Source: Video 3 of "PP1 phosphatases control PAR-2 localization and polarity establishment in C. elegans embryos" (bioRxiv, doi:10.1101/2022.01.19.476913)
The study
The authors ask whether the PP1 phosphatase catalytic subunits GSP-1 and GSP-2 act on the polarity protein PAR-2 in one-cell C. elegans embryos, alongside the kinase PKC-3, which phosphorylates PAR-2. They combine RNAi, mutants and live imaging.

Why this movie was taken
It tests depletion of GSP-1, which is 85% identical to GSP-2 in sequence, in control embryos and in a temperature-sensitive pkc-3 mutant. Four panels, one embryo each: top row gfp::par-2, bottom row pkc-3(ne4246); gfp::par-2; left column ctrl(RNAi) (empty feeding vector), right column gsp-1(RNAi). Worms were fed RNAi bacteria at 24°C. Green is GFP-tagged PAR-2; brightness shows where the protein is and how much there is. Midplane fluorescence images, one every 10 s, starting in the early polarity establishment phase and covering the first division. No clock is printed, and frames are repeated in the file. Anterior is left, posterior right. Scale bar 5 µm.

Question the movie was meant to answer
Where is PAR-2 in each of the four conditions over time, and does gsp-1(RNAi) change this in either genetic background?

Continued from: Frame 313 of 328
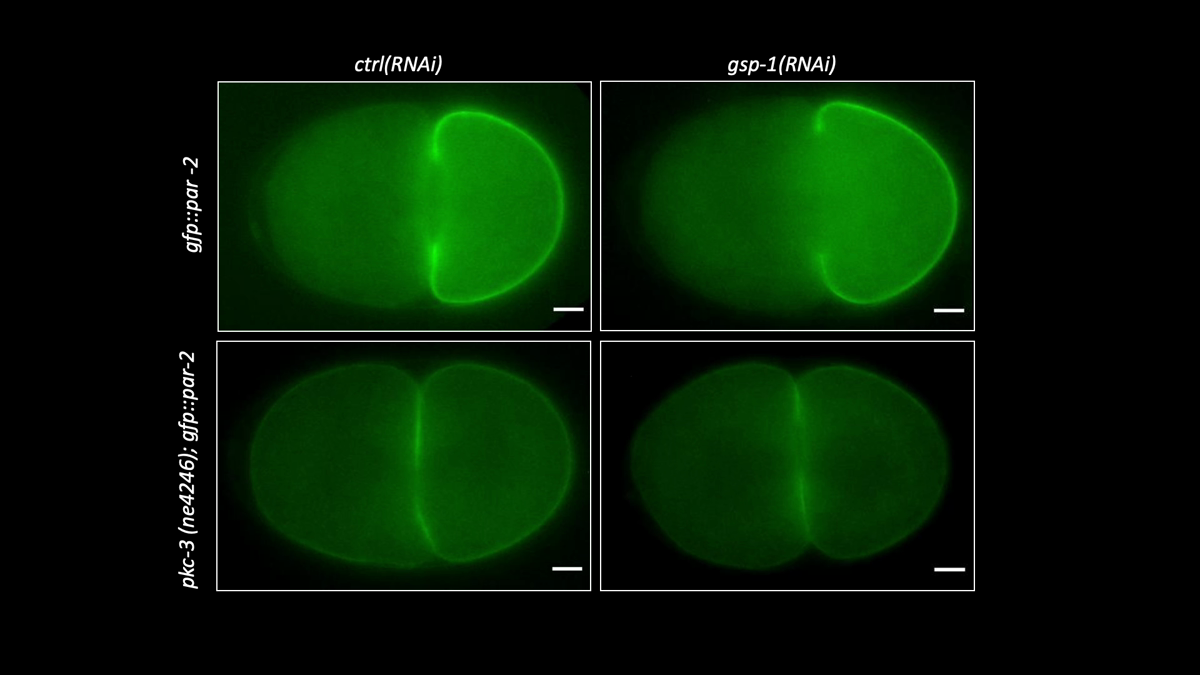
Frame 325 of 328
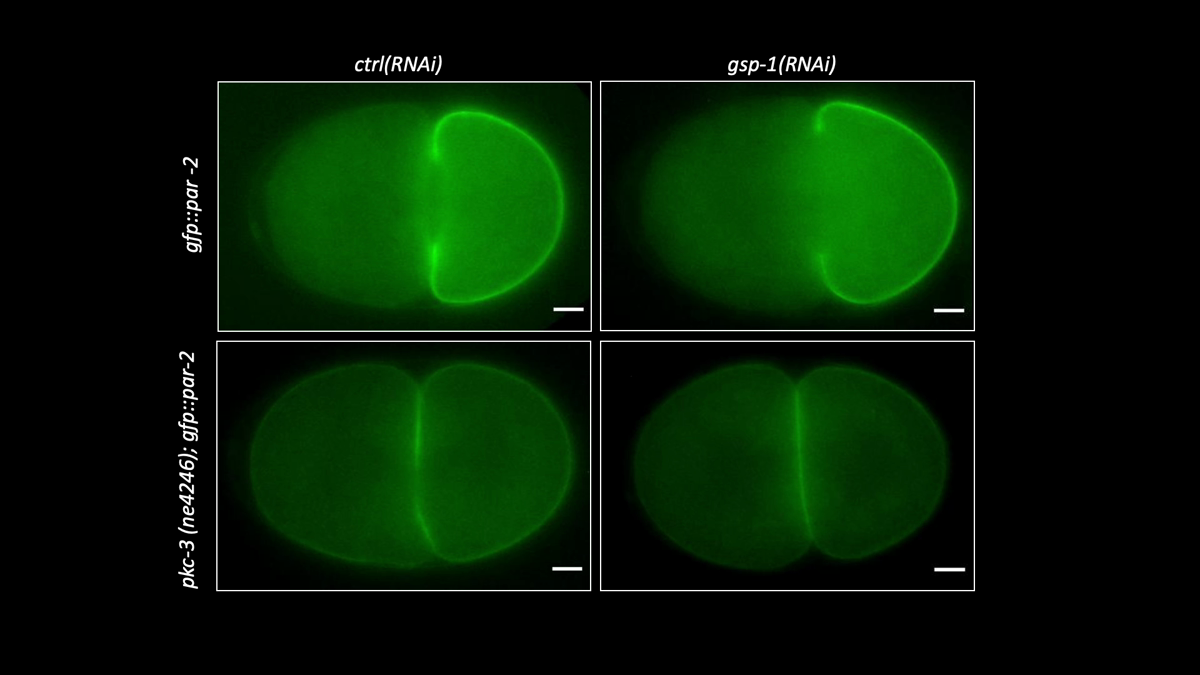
The GSP-1-depleted mutant finishes its first division. The middle of its partition, still diffuse between the two furrow arms, sharpens within about 10 s into one unbroken PAR-2-bearing line and then stays nearly straight. The contractile ring has probably just closed, bringing the two daughter membranes together at the midplane, although these images cannot show final abscission. The line's brightness needs only apposed membranes, not fresh PAR-2 recruitment. The anterior daughter is slightly larger, about 55% of the area, close to the mutant control's 54% and below the 59-60% that lay ahead of the unfinished furrows in the embryos with normal PKC-3. Both daughters keep a faint PAR-2 rim, with vague GFP-poor interiors that may be where their nuclei are re-forming.

The other three embryos do not change because their recordings have ended. The final comparison stands: gsp-1(RNAi) leaves PAR-2 posterior when PKC-3 is normal and all around the membrane when it is impaired. In these single embryos, GSP-1 is not detectably needed for PAR-2 localisation. The study's other movies point to GSP-2: its depletion clears the anterior in this mutant, and depleting both leaves PAR-2 mostly off the posterior cortex, so GSP-1 probably acts as a back-up.

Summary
The C. elegans zygote polarises by loading PAR-2 onto the posterior membrane while PKC-3 keeps it off the anterior; PP1 could counter PKC-3 by dephosphorylating PAR-2. Each 10 s image is held for about three file frames, so the movie spans about 18 minutes; the embryos are not stage-matched. With normal PKC-3, the control has a clear posterior domain by frame 22 and enlarges it from about a third to nearly half of the cortex by 62. The gsp-1(RNAi) embryo forms one by 62, probably later because it started younger, and matches the control in extent by 104 and in brightness by 146. Both keep it through pronuclear meeting and mitosis (188). They begin furrowing behind mid-embryo by 231 and ingress in step, with PAR-2 almost entirely on the smaller posterior side. These recordings stop before closure, at 252 (gsp-1(RNAi)) and 264 (control). Both pkc-3 mutants carry PAR-2 around the whole membrane from frame 1. Their cortices fold and then smooth without clearing PAR-2 anteriorly, but from about 104 the posterior rim becomes brighter, about 1.5 times the anterior one by 146. They cleave near the middle, the mutant control by 313 and the GSP-1-depleted mutant by 316, giving daughters of similar size that both carry PAR-2.

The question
PAR-2 becomes posterior in both embryos with normal PKC-3 and lies all around in both pkc-3 mutants; gsp-1(RNAi) changes neither pattern. Frames 188 and 252 show this best for normal PKC-3, and frames 1, 188 and 325 for the mutant. The weak early rim in gsp-1(RNAi) (frames 1 to 62) probably reflects age, though a modest delay cannot be excluded. The movie answers clearly for localisation in these embryos, but only partly for whether GSP-1 acts on PAR-2: there is one embryo per condition, no measure of knockdown, and bleaching. The study's other movies fill part of the gap. There, gsp-2(RNAi) clears the anterior in the same mutant, so a rescue would have been visible, and depleting both phosphatases impairs posterior loading. GSP-2 probably leads, with GSP-1 as back-up.

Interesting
First, the pkc-3 mutants are not fully unpolarised: their posterior rim gains on the anterior one during pronuclear migration and stays stronger until cytokinesis (104 to 272). It appears with and without gsp-1(RNAi), and in the mutant control of the gsp-2 movie. Residual kinase activity or a centrosomal cue could cause it; embryo tilt may contribute. Imaging a stronger loss of PKC-3 function with a uniform membrane marker would test this.

Second, brief PAR-2 patches flank the meeting pronuclei in gsp-1(RNAi) (between 104 and 146). PAR-2 may associate with centrosomal asters; in other work it binds microtubules, which protects it from PKC-3 (PMC4154684). Confidence is low to moderate. Imaging GFP::PAR-2 with tubulin and centrosome markers, and a microtubule-binding mutant, would test it.

Third, the GSP-1-depleted mutant's GFP-poor spindle region swings about 25 degrees in 20 s before a near-equal cleavage (231 to 272). Both ends may feel posterior-like pulling: par-3 mutants carry uniformly high cortical GPR-1/2 after metaphase (PMC2686839). The tilting is fairly certain, the cause is not. Tracking spindle poles and depleting GPR-1/2 would test it, with single mutants showing whether GSP-1 matters.

